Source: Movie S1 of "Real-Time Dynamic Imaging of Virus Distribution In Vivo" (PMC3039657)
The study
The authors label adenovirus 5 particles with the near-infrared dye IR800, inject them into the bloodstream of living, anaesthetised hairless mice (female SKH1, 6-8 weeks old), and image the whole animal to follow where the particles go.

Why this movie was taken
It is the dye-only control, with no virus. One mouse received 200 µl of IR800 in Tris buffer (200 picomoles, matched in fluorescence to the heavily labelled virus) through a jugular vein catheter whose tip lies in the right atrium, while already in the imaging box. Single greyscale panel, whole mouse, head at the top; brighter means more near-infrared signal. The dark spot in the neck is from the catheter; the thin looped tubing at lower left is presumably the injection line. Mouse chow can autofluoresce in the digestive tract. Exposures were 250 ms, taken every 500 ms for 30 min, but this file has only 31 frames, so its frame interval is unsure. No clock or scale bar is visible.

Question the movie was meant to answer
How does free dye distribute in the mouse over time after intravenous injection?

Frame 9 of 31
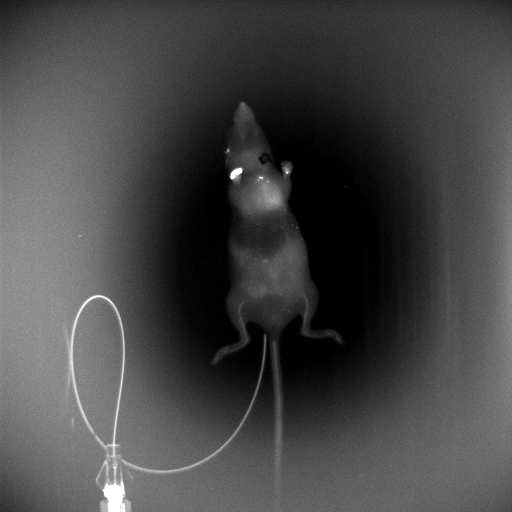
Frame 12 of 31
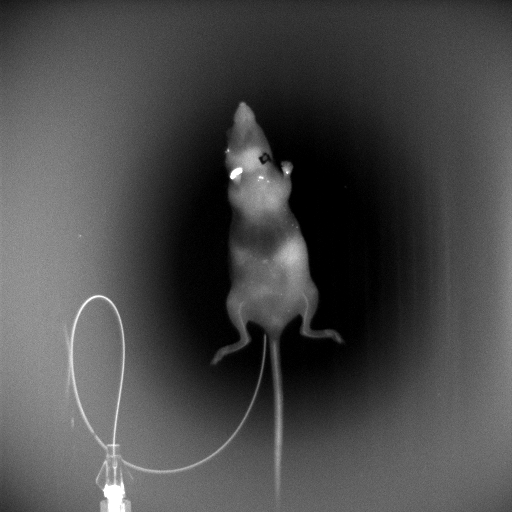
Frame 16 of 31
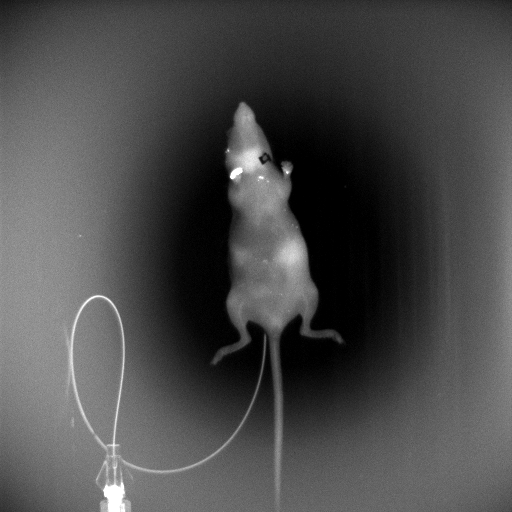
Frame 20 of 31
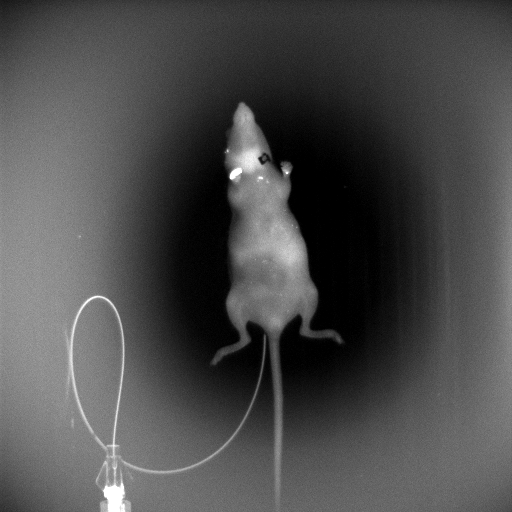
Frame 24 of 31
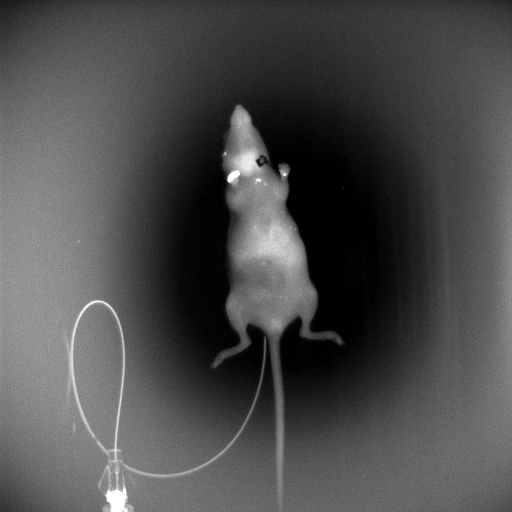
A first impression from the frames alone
The ventral neck holds free dye as the brightest large region of the body, with no washout. Seen: the neck starts to rise with the systemic arterial wave (frame 7), stands out strongly by frame 12 with a fairly distinct rear margin against the chest, levels off at about frame 20, and stays brighter than the liver to the end. The background predicts no neck signal beyond the dark catheter spot. Established: salivary glands are superficial and well perfused with permeable capillaries, so they could hold a small dye. Inference: gland retention is the leading reading. The notes did not consider leaky, inflamed tissue from the jugular cut-down, which would also light with arterial blood and then keep a small dye. Lymph nodes or thyroid are less likely given the width of the patch. If it is gland, free or detached dye could be mistaken for virus there.

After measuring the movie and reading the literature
Bright throat patch: dye trapping not shown
In the one mouse given free dye, a patch under the throat lights up with the arterial blood and stays bright, but the movie lasts only about 23 seconds, when dye still fills the blood everywhere, so trapping by a gland is not shown and a shallow blood-rich tissue is the simpler reading.

What would settle the question was not done: no excised tissue, no surgery-free neck and no second dye mouse. In the one dye mouse the blood signal barely falls during the movie, so blood and retained dye cannot be separated directly.

The observation itself is right. After dye enters the right heart, a broad ventral-neck patch begins to rise at frame 7, levels off near frame 17-20, is unsaturated, and is the brightest large region from about frame 13. By frame 31 the liver is almost equal (196 against 200 levels above baseline).

The interpretation outruns the data. Fitting the liver and leg to Fig 5A gives 0.75 s per frame, r 0.999; the movie is about 23 s long. Heart region, tail and thighs are also near plateau, so 'no washout' says little about retention.

The patch fills after the heart and with the thighs, as arterial supply would. After frame 17 it is flat, whereas snout and foreleg base rise about 1% per frame. In 2 of 2 virus mice, a patch at the same place also fills in the arterial phase, so a small permeant dye is not required. From frames 15-18 to 27-31 the neck and heart region change by similar factors in 3 of 3 mice: 1.02 and 1.00 (dye), 0.92 and 0.91 (light label), 0.79 and 0.76 (heavy label). Only the last falls enough to be a test, and it is virus.

Several measurements go the other way. Neck/heart at plateau is 1.5 with dye and 1.4 with light-label virus but 0.8 with heavy-label virus. The neck keeps more of its peak than the heart region in S1 (0.99 against 0.91) and S2 (0.89 against 0.74), though the heart peak includes the bolus. In S1 neck/thigh rises from 1.58 to 2.19 and neck/flank from 0.89 to 1.30. The neck fits 2.14 times the thigh (R2 0.997), but leg tissue itself takes up dye later, so this is not proof of blood.

I favour a shallow, blood-rich tissue (60%), probably salivary gland by position alone, over retention (25%) or surgical change (10%). The mechanism is inferred.

The paper does not discuss the patch, yet Fig 1 shows it until 75 s, when saturation takes over. The nearest study opened, PMC2778127, images the same dye family's first pass; the passages read mention no neck patch. PMC12844752 shows that dye in submandibular glands is visible from outside. What is new is a description in one mouse, probably of ordinary perfusion.

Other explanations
(1) Gland retention or fast extravasation of free dye (25%). For: higher plateau neck/heart in S1 than S3, neck/thigh and neck/flank rising through f20, Fig 1 patch still white at 75 s. Against: flat after f17 while snout and foreleg rise 1% per frame; S2 reaches neck/heart 1.4 with virus. A balance of uptake and loss, or very rapid equilibration, is not excluded. (2) Leaky or hyperaemic tissue after jugular surgery (10%). The paper describes the imaged mice as catheterized, so no control exists. Against leakage: no continuing climb; centroid near the outline midline, not on the dark spot (but the spot may mask one side); 72 h quarantine after receipt. Hyperaemia would look like blood pool. (3) Direct catheter leak (<1%): catheter track lights at f5, patch at f7. (4) Saturation, display scaling or drift (<2%). (5) Thyroid or nodes alone (about 3%): patch is about 20 px wide in a roughly 225 px nose-to-tail-base body.

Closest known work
Nearest: PMC2778127 (opened): tail-vein IRDye 800CW-2DG or 800CW carboxylate, real-time whole-body first pass through heart/lung, brain/limbs, kidney. Same dye family and method; differs in route and no neck catheter; the passages read mention no neck or gland patch, and its figure could not be viewed. PMC12844752 (opened): Cy7 nanoparticles by carotid artery make the submandibular glands visible in vivo, fading with time; different tracer and route. PMC11281978 (opened): free 800CW mostly clears within 24 h; nothing on salivary gland in the passages read. PMC10425993 and PMC9760430, opened: no relevant gland result found. PMC3039657 is the source. Left as new: only the description and time course of this neck patch in one dye mouse.

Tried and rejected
Rejected: catheter leak (onset order); saturation and non-linear display; stage shift from f22 corrected by registration. Tested but not decisive: late slope (no climb in the neck; the same measure detects rises in liver, snout and foreleg) and neck-versus-heart tracking (agrees 3 of 3, discriminating only in S3). Discarded: S3 neck/thigh, because the left-thigh ROI rises only 4-10 levels and is probably misplaced; S2 and S3 were measured unregistered with shifts up to 0.7 and 2.4 px. Not possible: left-right comparison (spot masks one side) and retention beyond about 75 s (figure saturated). Searches found no report of this patch; only titles and openings were seen for most hits.

